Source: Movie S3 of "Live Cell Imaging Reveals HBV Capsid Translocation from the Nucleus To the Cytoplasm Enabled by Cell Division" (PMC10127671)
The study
The authors use fixed-cell immunofluorescence and long-term live imaging of Huh7 human hepatocellular carcinoma cells to follow where HBV core protein (Cp), the subunit of the viral capsid, is found in the cell over time. They compare wild-type Cp with mutants that assemble differently.

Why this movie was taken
It shows the mutant Cp-V124W, whose point mutation favours protein-protein contacts and speeds capsid assembly in vitro. Cells were transfected with Cp-V124W carrying NeonGreen together with untagged Cp-V124W. No drug treatment is mentioned. Single panel, shown in greyscale; the signal is taken to be NeonGreen, so brightness reports tagged Cp. No separate nuclear or membrane marker is described. One image every 30 min, 136 frames, printed clock 0.00 to 67.50 hrs; by the methods, imaging began about 4 h after transfection. Scale not given. Arrows and outlines in some frames were added by the authors. The caption prints "V142W", apparently a typo for V124W.

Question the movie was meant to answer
Where in the cell is the fast-assembling Cp mutant found, and does its distribution change over time?

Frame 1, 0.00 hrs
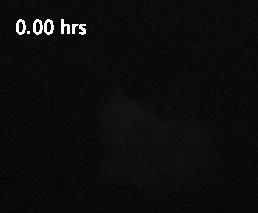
The Huh7 hepatoma cell here is making hepatitis B core protein (Cp) from transfected plasmids, without viral infection. From other work, Cp folds into dimers, and mostly 120 of these close into a capsid that, in infection, packages viral RNA and its polymerase for reverse transcription. Cp's arginine-rich tail binds RNA and carries signals for nuclear import and export, so where Cp sits depends on transport and probably on assembly too: free dimers can expose the tail, whereas a closed capsid largely tucks it inside and is big enough to strain passage through nuclear pores. V124W fills a hydrophobic pocket where dimers meet, strengthening contacts so that capsids form faster and at lower concentration. The experiment asks whether such early assembly changes where Cp accumulates. Untagged Cp is co-expressed, probably so that bulky NeonGreen-tagged subunits can be diluted into capsids.

About 4 h after transfection, the cell has barely begun to accumulate tagged Cp: a broad, angular haze just above background outlines what is probably one spread cell. Some of this could be autofluorescence. No nucleus, bright focus or nuclear–cytoplasmic difference can be resolved, so neither Cp's first location nor its assembly state can be read yet.

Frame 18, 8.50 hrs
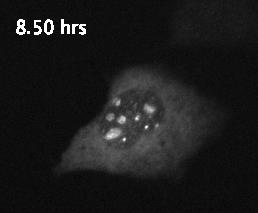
The cell is now making Cp-V124W steadily and splitting it between a diffuse cytoplasmic pool and compact bodies in the nucleus. Two small foci come first, at 2.5 h. Larger patches emerge at 4–5.5 h and sharpen into rounded or irregular bodies, while further small foci appear. Until about 6 h the nuclear area, even between the bodies, is at least as bright as the cytoplasm, so a good share of the earliest Cp enters the nucleus, probably as dimers with exposed import signals.

The large bodies are probably nucleoli: in Huh7 cells, Cp not carrying this mutation gathers early at nucleolin-positive sites, apparently as unassembled dimer (PMC8545122). The small foci may be Cajal or PML bodies, or Cp assemblies. No marker settles this here, and local concentration alone does not prove capsid formation.

Between the bodies, the balance reverses by 7–8.5 h: the nucleoplasm falls to about three quarters of the cytoplasmic brightness and the nucleus stands out as a darker oval. Binding in the bodies may drain free nuclear Cp, while fast assembly may trap newly made Cp in the cytoplasm as capsids too small to resolve; faster export could also contribute.

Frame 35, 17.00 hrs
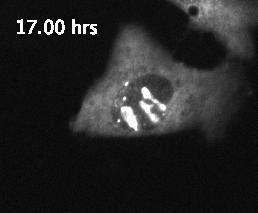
Cp-V124W keeps concentrating in the same nuclear bodies while the cytoplasmic pool also grows, so its two-compartment distribution persists as expression rises. The large bodies brighten and grow much more than the nucleoplasm around them, which stays dimmer than the cytoplasm. Newly imported Cp is therefore probably captured in the bodies rather than left free.

From about 11.5 h the bodies remodel. One stretches into a bar by 13–14 h, and several separate bodies give way to a few long, branched ones by 17 h. Nucleoli can fuse, so fusion is plausible, but an apparent join at 11.5 h is separate again by 13 h, and the nucleus turns and changes shape, so overlap also contributes. Bodies that stay elongated rather than rounding up suggest a stiff or tethered material, perhaps Cp bound to nucleolar RNA or assembled there. Small foci persist, though fewer are visible.

A neighbouring cell now also accumulates cytoplasmic Cp, with some bright foci at 13 h.

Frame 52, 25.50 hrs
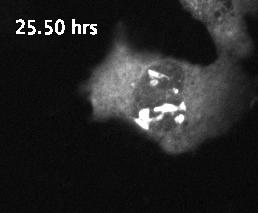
The cell keeps Cp-V124W divided between bright nuclear bodies and a diffuse cytoplasmic pool, but the bodies never settle into a stable arrangement. Several separate pieces at 21 h become an arch at 22.5 h, a mass around a dark gap at 24 h, and angular bars reaching the nuclear edge by 25.5 h. The consolidation I described at 17 h was therefore not a one-way fusion. Cp bodies may join and break, but nuclear turning through the focal plane could produce part of this.

Liquid-like bodies would tend to round up, so the persistent corners and thin bridges favour a stiff or tethered material. Cp may be distorting nucleoli, or packing as assemblies into gaps between chromatin; both are guesses.

The nucleoplasm stays dimmer than the cytoplasm, consistent with continued capture of nuclear Cp. Cytoplasmic Cp rises little overall; its brighter side coincides with the cell margin pulling in, so thickness may contribute. The nucleus stays intact, so mitosis does not explain the remodelling.

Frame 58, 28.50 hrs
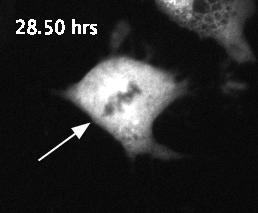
The hepatoma cell enters mitosis, and its large Cp-V124W bodies disperse. They keep changing shape inside an intact nucleus until 27.5 h. By 28 h the nuclear boundary and nearly all the bodies are gone, and Cp fills the cell around a dark, irregular zone, probably condensed chromosomes that exclude it. By 28.5 h these form a narrow metaphase-like plate, and the cell has contracted, leaving thin processes.

The bodies come apart within one 30-min interval, so most of their Cp was not locked in a permanent aggregate; the stiffness I inferred must be reversible. Nucleoli normally disassemble as mitotic kinases act, so this fits a nucleolar scaffold without proving it. Phosphorylation of Cp's tail could also loosen RNA binding. Dispersed Cp could still be dimers or capsids.

Released nuclear Cp and a thicker, rounder cell probably both brighten the cytoplasm. Cp is brightest on both sides of the plate, where the spindle should lie, through microtubule association or because the spindle excludes organelles. One focus beside the chromosomes and another in the cytoplasm outlast the large bodies at 28 h, so dispersal is not quite complete; by 28.5 h neither stands out, either dissolved or hidden by the brighter cytoplasm.

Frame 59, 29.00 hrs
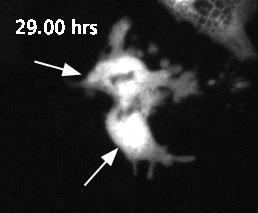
The hepatoma cell has gone from metaphase to late anaphase and begun cytokinesis, sharing its Cp-V124W pool between two future daughters. The single dark plate is now two roughly parallel dark bars, the separated chromatid sets, and the cell has elongated and narrowed between them, presumably through an actomyosin furrow. All of this fits within one 30-min interval, so the high Cp load does not visibly block segregation.

Cp still avoids the chromosomes, and no large bodies have re-formed. It is very bright on the pole side of each set and also between them, where the spindle midzone should be. This fits the spindle association or organelle exclusion I suggested earlier, but contraction also thickens the cell, and much of the signal is saturated. That brightness would hide any small foci, so complete dispersal cannot be claimed.

Lobed, Cp-filled protrusions on one flank are probably blebs from cortical contraction; the thin processes are probably retraction fibres.

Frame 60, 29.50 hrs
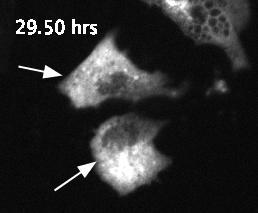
The hepatoma cell has finished dividing into two visibly separate daughters, both of which inherit Cp-V124W mainly in the cytoplasm. A dark gap now divides them; a thin midbody bridge could still go undetected, so final abscission is not shown. Each daughter has a broad, dim nuclear area in place of the narrow chromatid bar, so chromatin is decondensing and a nuclear envelope is probably re-forming around it.

Neither nucleus has regained the large Cp bodies. Envelopes normally close tightly around chromatin and leave bulk cytoplasm outside, so mitosis has effectively moved the former nuclear Cp into the cytoplasm. Whether it can return should depend on import: dimers could probably re-enter more readily than capsids, but half an hour is too soon to judge.

The daughters are already spreading into angular shapes as their near-saturated signal falls, supporting cell thickness as part of the mitotic brightness. Fine cytoplasmic foci are now resolved, possibly Cp clusters or Cp packed between organelles. The lower daughter stays brightest on its former pole side.

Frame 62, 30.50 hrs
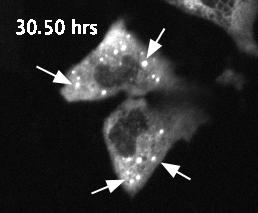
Both daughter cells are gathering the Cp-V124W they inherited into discrete cytoplasmic bodies, while their re-formed nuclei remain poor in Cp. The fine foci of 29.5 h give way to fewer, brighter, rounder ones by 30 h, and by 30.5 h they stand out sharply. In the lower daughter, the bright pole-side patch breaks up into separate foci, and its diffuse cytoplasmic signal falls through recruitment, cell spreading or both.

This happens in both daughters within an hour, so existing Cp is probably condensing rather than new Cp accumulating. Falling mitotic kinase activity could dephosphorylate Cp's tail and restore RNA binding; clustered capsids, leftover nucleolar or PML material, or vesicle uptake are alternatives. The round shapes contrast with the angular nuclear bodies, but do not prove liquidity.

The nuclei now have clear edges and no bright bodies. Cp may be too assembled or too firmly held to re-enter, though import may simply need longer. The daughters' margins now meet, with a dark line still between them.

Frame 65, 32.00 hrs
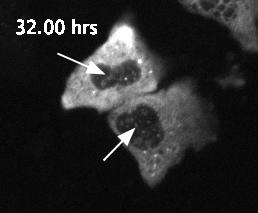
Both daughters are now dismantling their cytoplasmic Cp-V124W bodies while small Cp foci build in their nuclei. The bodies dim slightly until 31.5 h, then drop sharply by 32 h to a few weak specks, so they were temporary stores rather than permanent aggregates. Loss in both cells makes focus drift an unlikely sole cause.

The nuclei smooth out, and the lower one enlarges. Faint specks appear in them from 31 h; by 32 h the lower nucleus holds several dim, rounded patches and the upper one a sharp focus. In other cells, two kinds of nuclear body behave like these cytoplasmic ones: nucleolus-derived foci, which dissolve in early G1 as nucleoli rebuild, and cytoplasmic PML assemblies, which shrink after mitosis as their components return to the nucleus (PMC6721746). Cp may be riding on either. PML has some support, because in hepatoma cells a drug that promotes Cp aggregation drives it into foci that overlap PML and not nucleolin (PMC5907649).

This weakens my suggestion that inherited Cp cannot re-enter, although newly made Cp could supply the foci. The nucleoplasm is still only about a third as bright as the cytoplasm, so much of the released Cp probably stayed outside.

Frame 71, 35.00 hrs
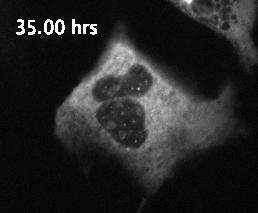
The two daughters merge back into one binucleate cell, probably because cytokinesis regressed before final abscission. The dark line between them is lost by 32.5 h, with a brightness step still in place. By 33–33.5 h that step blurs into a gradient across continuous cytoplasm, and by 35 h the two nuclei lie side by side. The visible separation at 29.5 h therefore probably hid a persistent bridge; fusion after abscission is possible, and overlap alone would not explain the evening out. Hepatocytes often become binucleate this way, so Cp-V124W need not be the cause.

The levelling signal suggests that much cytoplasmic Cp is mobile, as dimers or small assemblies such as capsids. Most remaining cytoplasmic foci vanish early.

Both nuclei keep small sharp foci and dim rounded patches, probably nucleoli, but remain darker than the cytoplasm. Cp is re-entering or being retained only slowly, with no large bright bodies after 3 h. The lower nucleus's transient side lobe suggests a pliable envelope.

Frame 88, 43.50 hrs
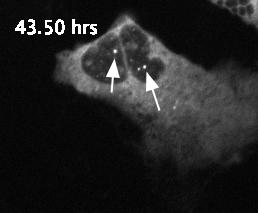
The binucleate cell is now concentrating nuclear Cp-V124W at a few small sites instead of rebuilding the large bodies it had before mitosis. One nucleus already held a sharp focus at 35 h and has two prominent ones by 39–40.5 h. Its partner, with only weak specks at first, develops a clear focus by 40.5 h, and by 43.5 h each nucleus has one dominant round focus (authors' arrows).

The rounded, probably nucleolar patches stay dim, so Cp is not simply refilling nucleoli. The foci may be Cajal or PML bodies, or Cp assemblies growing by capturing free subunits. Growth at a few sites would suit a strongly self-associating mutant, but movement through focus contributes to brightness.

The nucleoplasm remains at less than half the cytoplasmic brightness 14 h after division, supporting limited re-entry or retention. A thin Cp-containing strip keeps the nuclei separate, and one stays deeply notched.

In the neighbour, round Cp-excluding compartments that were already present before this cell divided now enlarge, several becoming much wider than before by 38–39 h. They may be vacuoles or lipid droplets; their cause is unclear.

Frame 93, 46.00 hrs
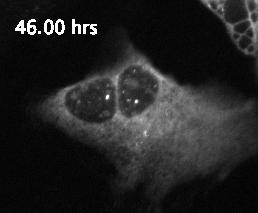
The binucleate cell keeps feeding Cp-V124W into one dominant focus per nucleus. Each focus stays bright for all 2.5 h and looks larger by 45-46 h, the left one becoming slightly elongated, so these are stable sites rather than passing fluctuations. Smaller companions remain dim, and the broad nucleolus-like patches gain little. One possibility is that larger assemblies outcompete smaller ones for a limited supply of free nuclear subunits; a pre-existing Cajal or PML body with more binding sites would look similar. Elongation could also reflect two foci joining, but no join is resolved.

The nucleoplasm stays darker than the cytoplasm, so growth at the foci does not signal general nuclear refilling.

Both nuclei lose their notches and become smooth ovals by 46 h, fitting a pliable envelope, although turning could contribute. Beside them, a lone cytoplasmic speck becomes a small cluster from 45.5 h, perhaps Cp collecting near the centrosome or in lysosomes.

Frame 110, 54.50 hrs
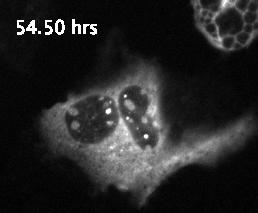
The binucleate cell now loads Cp-V124W into its nucleolus-like patches as well as the dominant foci. The patches brighten gradually from about 49 h and are compact, rounded bodies by 54.5 h. Several lesser foci also sharpen, so my picture of one large assembly starving its companions is weakened. The nucleoplasm stays dark, which fits continued slow import with rapid capture, and suggests that nucleolar refilling was delayed rather than blocked. The patches stay much dimmer than the dominant foci, probably because the two sites bind or assemble Cp differently.

Between 50 and 51.5 h the cell pulls in its broad sheet on one side, leaving a narrow arm. Its cytoplasm brightens as it contracts, so thickness probably contributes as much as new Cp. The nucleus nearest that retreating margin notches and narrows, probably under cytoskeletal load, while its partner rounds up. The bright patches in the notch may be cytoplasmic Cp. Cytoplasmic specks persist below the nuclei, and the neighbour remains heavily vacuolated.

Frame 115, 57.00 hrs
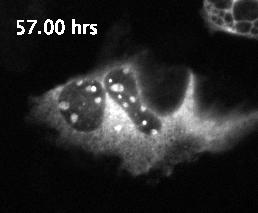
The binucleate cell keeps loading Cp-V124W into its nucleolus-like bodies, which brighten in both nuclei, most clearly from 56 h, and now approach the small round foci in intensity. Growth is therefore no longer focused on one dominant site per nucleus. The largest body is uneven inside, perhaps because Cp occupies only some nucleolar subregions. The nucleoplasm stays darker than the cytoplasm, still consistent with capture of a small imported pool, although compaction or focus could add brightness.

The cell is also reshaping quickly. By 55.5 h its cytoplasm spans the angle beside the arm around a dark oval, which widens by 56.5 h into a smooth concave margin ending in a sharp tip, suggesting actomyosin tension between adhesions. A vacuole opening or an unlabelled neighbour pressing in are alternatives. The adjacent nucleus narrows and bends along this margin, probably under load. Some patches I called possibly cytoplasmic in its notch now appear to be bodies at the nuclear edge. Cytoplasmic specks gather into one bright cluster.

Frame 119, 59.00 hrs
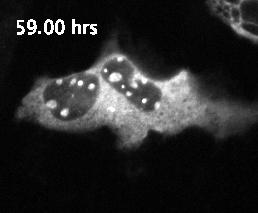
The binucleate cell is releasing the curved margin that squeezed one nucleus while keeping its Cp-V124W bodies largely in place. The sharp tip shortens mainly between 57 and 58 h and is a blunt corner by 59 h, as the concave edge flattens; the opposite sheet retracts to a short lobe. An adhesion probably slipped under actomyosin tension, which makes a vacuole less likely as the cause of the curve.

The squeezed nucleus shortens and broadens as the margin flattens, supporting mechanical load. By 59 h a fresh notch carries bright cytoplasm into its waist, where it meets an edge body; an envelope fold is likely, so this local brightness need not be nuclear Cp.

Most bodies keep their order despite this deformation, suggesting tethering to chromatin or the envelope. In the other nucleus, a touching pair separates without fusing, fitting distinct bodies. Nucleolus-like bodies brighten further, and the largest begins to saturate. But cytoplasm and nucleoplasm also brighten, by roughly a third to a half, as the cell contracts, so greater thickness probably explains part of the gain. The nucleoplasm still stays well below the cytoplasm.

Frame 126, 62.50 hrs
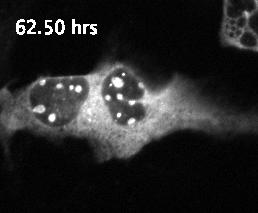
The binucleate cell turns and reshapes its squeezed nucleus while the Cp-V124W bodies stay essentially where they are within it. Between 60 and 61 h most of this nucleus's bodies sweep round together, and the nucleus broadens from a bent rod into a rounded, bilobed shape by 62.5 h. The shared turn and preserved order strengthen the case for bodies anchored to chromatin or the envelope; microtubule motors or actin flow may drive it.

The open notch narrows to a thin, Cp-bright cleft ending among bodies, supporting an envelope fold filled with cytoplasm. That fold persists as the nucleus rounds, so it may be held by lamina or chromatin attachments as well as by external load.

The cell spreads a new lobe beyond the other nucleus as its old corner fades, suggesting shifting adhesions. The cytoplasmic cluster scatters into specks by 61 h and partly regathers, so it is loosely held, perhaps vesicular. Whether nuclear loading continues can no longer be read from the largest body, which is saturated. In the other nucleus, one of two neighbouring nucleolus-like bodies becomes uniformly bright while the one at the nuclear edge keeps a dimmer interior, so the bodies fill unevenly. The nucleoplasm stays dark.

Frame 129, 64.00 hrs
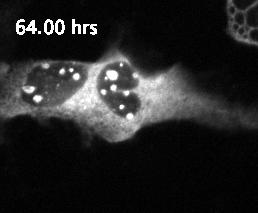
The binucleate cell holds its Cp-V124W bodies in place while its cytoskeleton keeps reshaping the nuclei. The left nucleus tilts and flattens into an oblique wedge by 64 h, its lower side becoming straight and hazy against the cytoplasm, probably because the envelope now slopes through the focal plane. Its bodies keep their order, and the other nucleus retains nearly the same constellation, further supporting tethering. The cleft still ends at the same body although its mouth opens, so this fold is probably held from inside.

The body at the left nucleus's edge still has a bright rim around a dimmer part. It has been uneven inside for hours, through several changes of nuclear shape, so tilt alone is unlikely to explain it; Cp may reach the periphery of this nucleolus-like body before its interior. The largest body is saturated, so any further loading there is hidden, and the nucleoplasm does not refill.

The lower lobe contracts to a smooth, rounded margin, and the cytoplasmic cluster loosens into weak specks. In the neighbour, swollen compartments leave Cp in thin cytoplasmic partitions.

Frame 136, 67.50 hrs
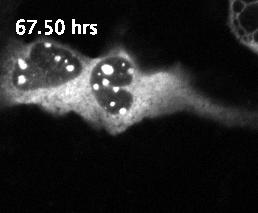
The binucleate cell ends the movie with Cp-V124W still split between tethered nuclear bodies and a diffuse cytoplasmic pool. Both constellations keep their order and the nucleoplasm stays dark. The largest body keeps about the same area, but it is saturated, so whether Cp is still being added to it cannot be judged. Compared with the large branched bodies before mitosis, Cp now occupies many compact ones in a nucleoplasm much darker, relative to the cytoplasm, than before division: its nuclear distribution was reset by division and only partly rebuilt over 38 h.

The left nucleus indents on its outer side from about 66 h, beside an edge body, while its hazy lower border sharpens. That body's dimmer centre closes into a solid wedge by 67–67.5 h. Gradual filling from the rim inward would explain this, and suggests that loading continues at some sites, though turning could expose a different section.

The partner's cleft persists at the same body. The lower lobe loses its smooth margin by 65 h and becomes ragged and pointed, while the trailing arm narrows, suggesting continued adhesion turnover and contraction. Assembly state remains unresolved: these bodies show where Cp gathers, not whether it forms capsids.

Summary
The Huh7 cell makes Cp-V124W and divides it between a diffuse cytoplasmic pool and nuclear bodies. At 0 h Cp is barely detectable. Small nuclear foci appear at 2.5 h and larger, probably nucleolar bodies by 4–8.5 h; these grow and remodel until 27.5 h. The nuclear area is at first at least as bright as the cytoplasm. From about 7 h the nucleoplasm becomes dimmer, probably because bodies capture imported Cp while assembly or export limits free nuclear Cp.

Mitosis resets this arrangement. Nearly all bodies disperse by 28 h, and Cp floods the cell around the chromosomes. Re-forming nuclei leave most Cp outside at 29.5 h. Cytoplasmic Cp bodies form by 30–30.5 h and largely disappear by 32 h, as weak nuclear foci emerge. The daughters apparently rejoin as one binucleate cell by 35 h. Small foci dominate each nucleus around 43.5 h. Nucleolus-like patches then brighten from about 49 h, the largest roughly threefold by 59 h, after which its signal saturates. By 67.5 h, many compact, apparently tethered bodies lie in dark nucleoplasm within Cp-rich cytoplasm.

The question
Cp-V124W is found in both compartments, and its distribution changes. Early Cp is at least as bright in the nucleus (2.5–6 h), and then occupies nuclear bodies and cytoplasm (8.5–27.5 h). Mitosis mixes these pools (28–28.5 h), and the new nuclei start Cp-poor, with Cp mainly cytoplasmic (29.5–35 h). Nuclear bodies then refill slowly (43.5–67.5 h), but the nucleoplasm never regains its earlier share. Division causes the largest shift.

The study's companion movies, one dividing cell each, help. In the wild-type cell, Cp fills the nucleus more diffusely, leaves it about 2 h before division, and afterwards stays mainly cytoplasmic for over 30 h, without large nuclear bodies. In the Y132A cell, whose Cp is assembly-deficient (PMC8545122), the signal stays diffuse and the nuclei do not remain dark after division. So Cp-poor nuclei after division are not special to V124W and may need assembly; the bright nuclear bodies in the dividing cell are the mutant's difference. In fixed Huh7 cells, untagged V124W was cytoplasmic in 57% and in both compartments in 43% (PMC8545122). Without a nuclear-body marker, an assembly readout or more cells, the movie cannot show that fast assembly causes this pattern.

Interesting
1. Cytoplasmic Cp bodies form and vanish within about 2.5 h after anaphase; the wild-type cell shows no comparable burst, only small scattered specks. Cp may ride on nucleolus-derived foci or PML assemblies, or condense as kinase activity falls. The event is clear, its cause uncertain. Image Cp with nucleolar and PML markers, and test tail phosphosite or RNA-binding mutants.

2. The separated daughters become binucleate (32.5–35 h). Cytokinesis probably regressed, as it can late in human hepatocytes when the membrane loses its hold on the midbody (PMC11090133), although later fusion is possible. I am fairly confident of the merger, but one division cannot implicate Cp. Add membrane and midbody markers, then count failures with V124W, wild-type Cp and NeonGreen alone.

3. The neighbour forms Cp-excluding compartments from about 25 h, and they enlarge through the rest of the movie. These could be vacuoles or lipid droplets, and could reflect toxicity from Cp load or transfection. The swelling is clear; a link to Cp is a guess. Stain for lipid and endolysosomes, and relate swelling to Cp level in many cells, with tag-only and untransfected controls.

